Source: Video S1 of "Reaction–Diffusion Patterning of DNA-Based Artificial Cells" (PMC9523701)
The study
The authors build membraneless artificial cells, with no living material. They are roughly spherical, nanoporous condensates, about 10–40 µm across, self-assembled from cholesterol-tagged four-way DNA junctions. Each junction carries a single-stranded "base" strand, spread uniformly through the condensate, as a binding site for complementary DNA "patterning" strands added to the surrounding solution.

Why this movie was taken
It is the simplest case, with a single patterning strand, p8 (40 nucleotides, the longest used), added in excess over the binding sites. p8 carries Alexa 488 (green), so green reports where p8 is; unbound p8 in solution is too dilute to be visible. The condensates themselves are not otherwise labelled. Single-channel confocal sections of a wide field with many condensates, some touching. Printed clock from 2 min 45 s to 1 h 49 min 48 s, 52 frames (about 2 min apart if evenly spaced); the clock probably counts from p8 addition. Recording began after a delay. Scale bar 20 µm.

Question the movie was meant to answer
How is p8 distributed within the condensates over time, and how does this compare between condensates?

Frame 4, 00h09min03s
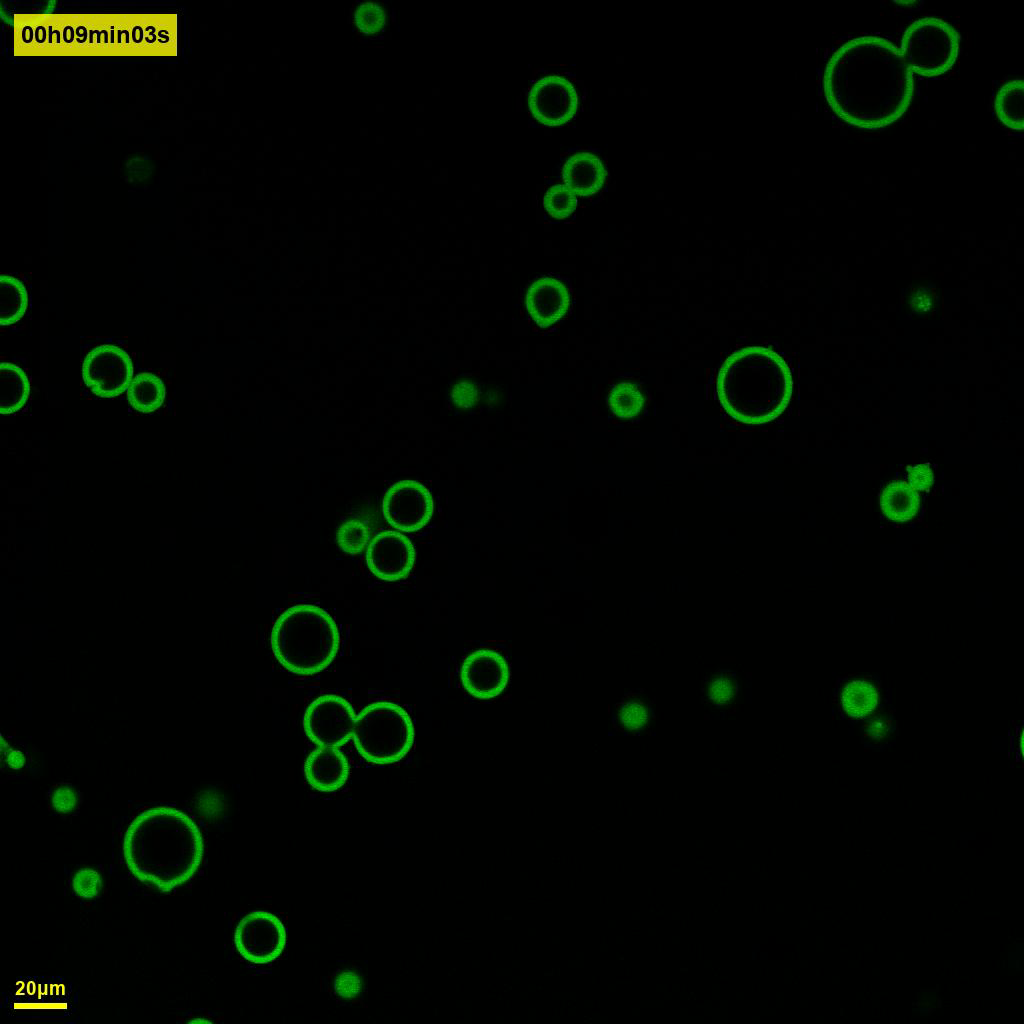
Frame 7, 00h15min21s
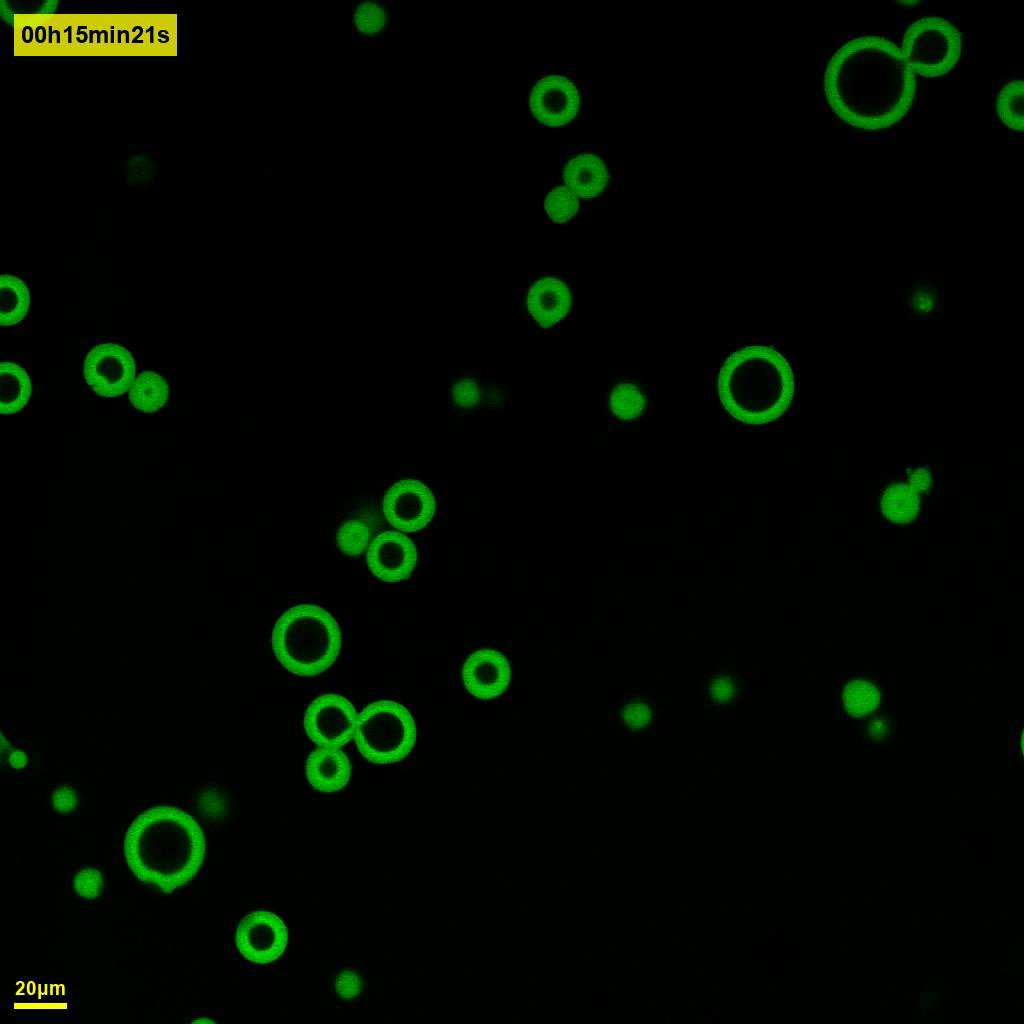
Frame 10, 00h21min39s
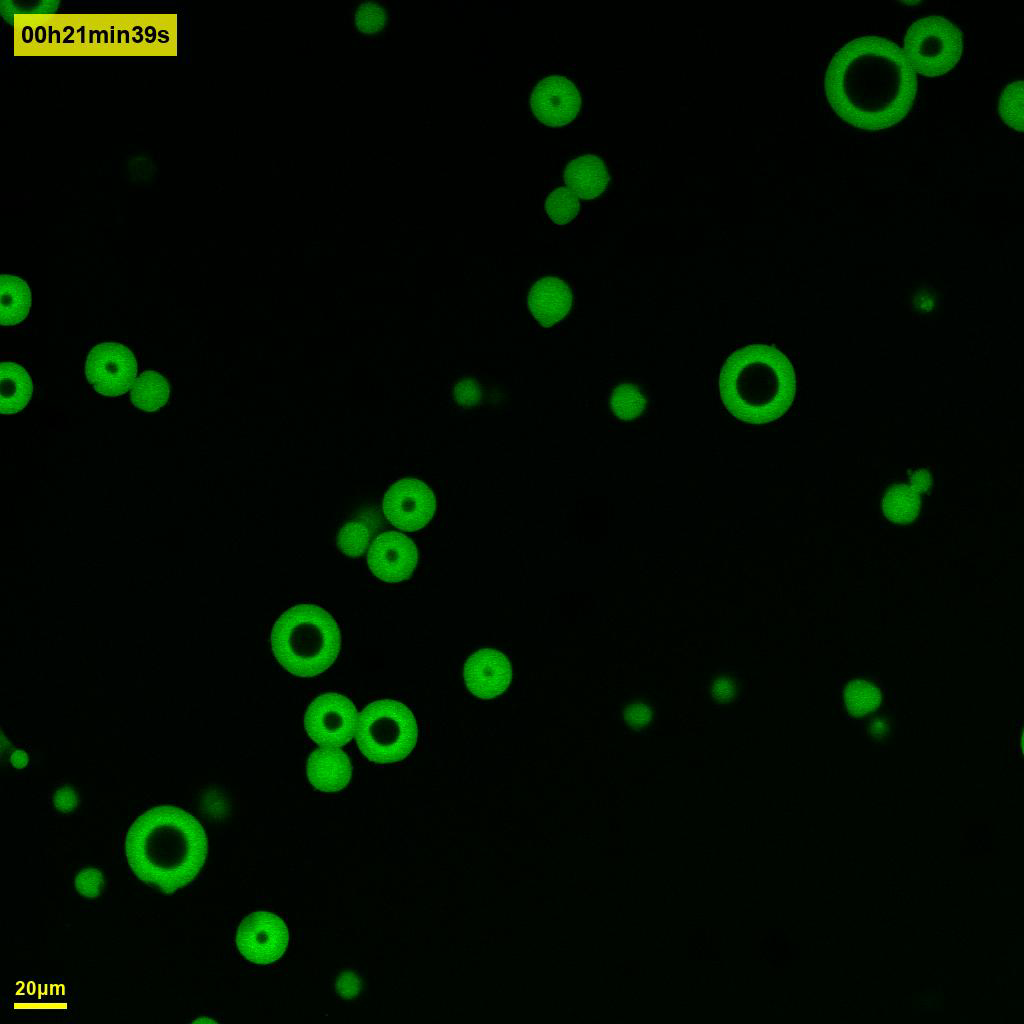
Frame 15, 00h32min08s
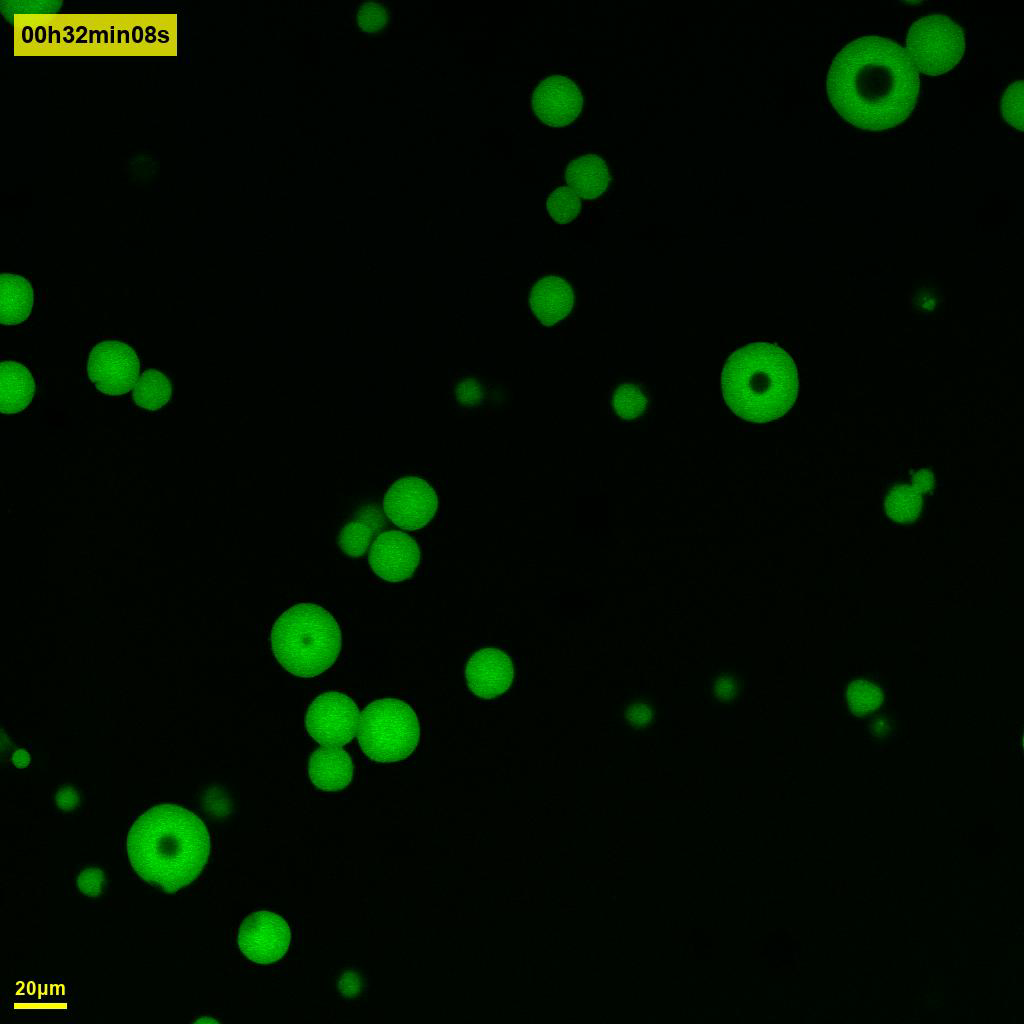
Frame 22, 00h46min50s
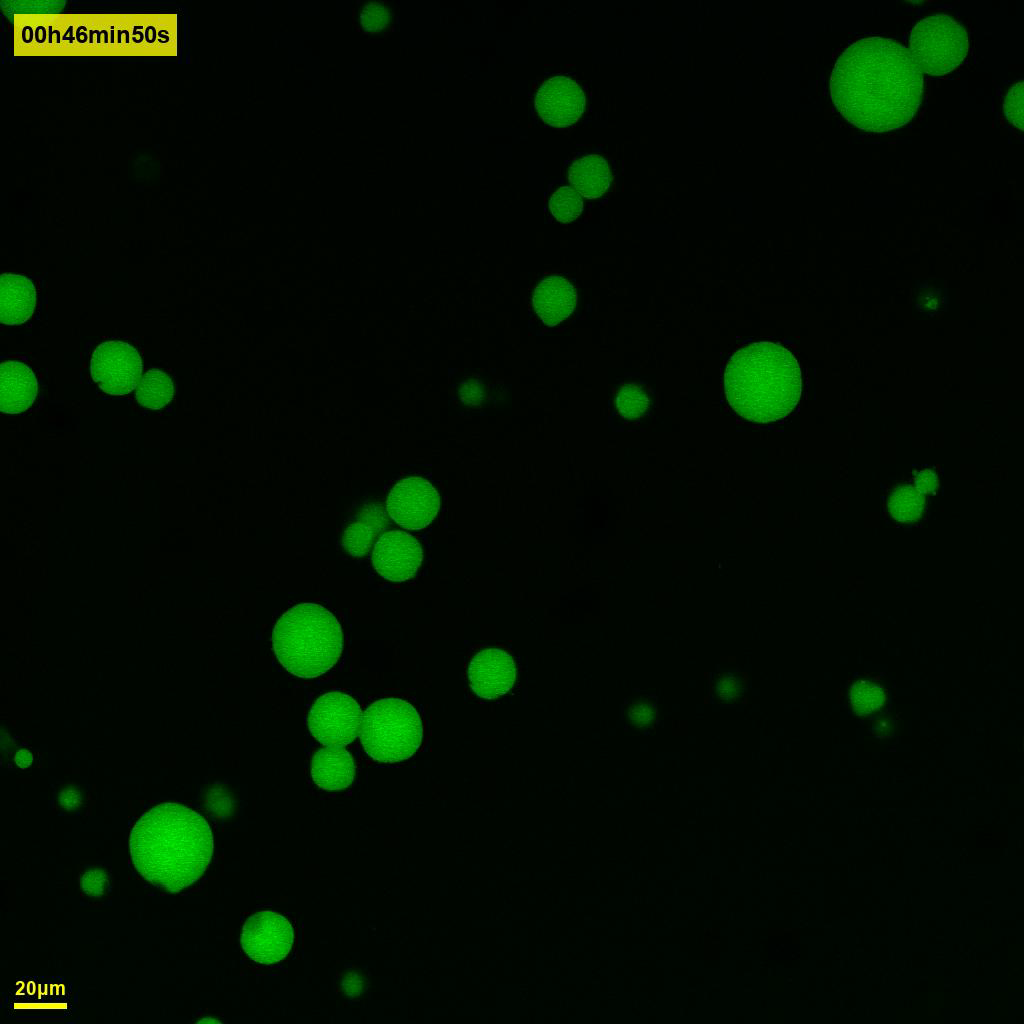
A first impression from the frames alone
The condensate network swells as it takes up p8 and stops when full. Seen: centres of fused or touching neighbours move about 4–7% apart during loading, then hold steady for an hour. Edge brightening or thresholding cannot move centres apart. Inference: hybridised, charged 40-nt strands add osmotic and electrostatic pressure, and stiff duplex replaces flexible single strand, so the gel expands (roughly a fifth in volume if isotropic). Patterning would then be chemo-mechanical as well as chemical. Since nothing but p8 is labelled, the swelling cannot be measured independently here.

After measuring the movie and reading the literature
Joined DNA droplets move slightly apart while filling
As DNA gel droplets fill with a long complementary strand, most joined droplets move a few percent apart (5 of 6 pairs here, 10 of 13 in a sister movie), which is consistent with slight swelling, but focus drift and loosening contacts mean that swelling itself is not proven.

The first reader saw joined condensates move apart as p8 filled them, and inferred that the network swells. What is missing comes first: nothing but p8 is labelled, there is no non-binding strand or salt control, and the z-stacks are not available, so volume cannot be measured here.

The movement is real. Between frames 2 and 22, 5 of 6 touching pairs separate by 2.6-4.7% and the sixth by 0.8%. By the end 4 of 6 remain more than 1% apart; the triplet roughly holds, small pairs drift back. The 7% figure is not reached by reliable fits. Distant pairs and field scale are unchanged. Near pairs not in contact also separate by about 1%, so part of the motion is rearrangement.

It repeats in the three-strand movie: 10 of 13 touching pairs separate, 2 approach, median 3.8%. When a stop strand holds p8 as a thin rim, pairs do not separate on average, though 2 of 6 do; non-touching near pairs shrink there too, so this is weak as a negative control.

Is it swelling? Focus drifts, so large sections grow while small ones shrink. Treating condensates as spheres on glass with a free focal height gives 2.3-2.4% linear growth in the main movie (bootstrap 1.9-2.8%), about 7% in volume and not a fifth. The same fit in the three-strand movie gives only 0.7% with little gain. Slight swelling plus loosening of contacts is the best account, at about 0.55; loosening or shifting alone is the main rival.

Two other sights are suggestive and untested. Necks that exclude p8 at the start are filled by frames 6-8, by a split or simply by inward diffusion. In the three-strand movie at least five larger condensates show dark lines and some cores become irregular. A swelling shell around an unswollen core could cause cracks, but grain boundaries with less p8 are not excluded, and none of three large main-movie condensates shows a line. Osmotic or electrostatic cause was not tested.

The paper does not discuss swelling or cracking. Its model fixes the radius, its p8 maps use a fixed radial axis, and touching condensates were left out. Its SAXS compares condensates with and without the base strand, not with p8 bound. Swelling of DNA gels by added strands is known where the strand alters load-bearing links; what is left as new is a possible small effect at dangling sites in this material.

The decisive test uses data the authors describe: bright-field z-stacks, giving volume against time without p8 fluorescence.

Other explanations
1. Contacts open or neighbours shift without swelling (0.3). For: all four necks measured start dark or dim and fill (T1-T2 8 v rim 95 at frame 1, 126-174 v about 190 by frames 6-8), near non-touching pairs move, T1-T3 loosens. Against: the T1-T2 separation to radius-sum ratio stays 0.93-0.94 after frame 3, and isolated condensates also need growth in the main-movie fit. Inward diffusion from the neck rim could fill a neck with no split.
2. Focus drift, or tilted clusters settling, as the sole cause (0.15). Drift is certain. It cannot separate centres of level spheres but can shift those of irregular or tilted bodies. Against: distant pairs are flat and the separation tracks loading.
3. Edge brightening, thresholding or magnification: rejected; edge bias has the opposite sign and far pairs are flat.
4. The 'fifth in volume' figure: not supported; 2.3% linear is about 7%.
5. Dark lines as pre-existing grain boundaries with less p8, not cracks: not excluded.

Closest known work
Nearest opened: PMC7912653 (passages): DNA gel microbeads swell and shrink as strands lengthen or shorten their bridges; it also cites hairpin and chain-reaction swelling. Same: strand binding changes bead size. Differs: the strand acts on a load-bearing link; here p8 binds a dangling strand.
PMC6318656 (passages): DNA-polyacrylamide gels swell as a probe breaks crosslinks, paced by strand diffusion and binding. Differs: covalent gel, crosslink loss.
PMC6138645 (abstract only, not opened): strand-displacement control of gel expansion.
PMC9523701 (source): same movies, swelling not reported.
Left as new: a possible small size change on binding to a non-load-bearing site in cholesterol-DNA condensates. Five searches found no report; coverage is limited to open papers.

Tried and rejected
Raw section radii as a swelling measure: rejected, focus drift enlarges large sections and shrinks small ones. Magnification: rejected, far pairs flat. Focal-height fit in si_006: did not show clear swelling. First automatic tracking gave no output and was replaced. Stop movie as a clean negative: downgraded, 15-23 of about 85 condensates tracked and mixed signs. Crack lines in three large main-movie condensates: none obvious, while the same averaging shows them in si_006; they were not counted systematically.

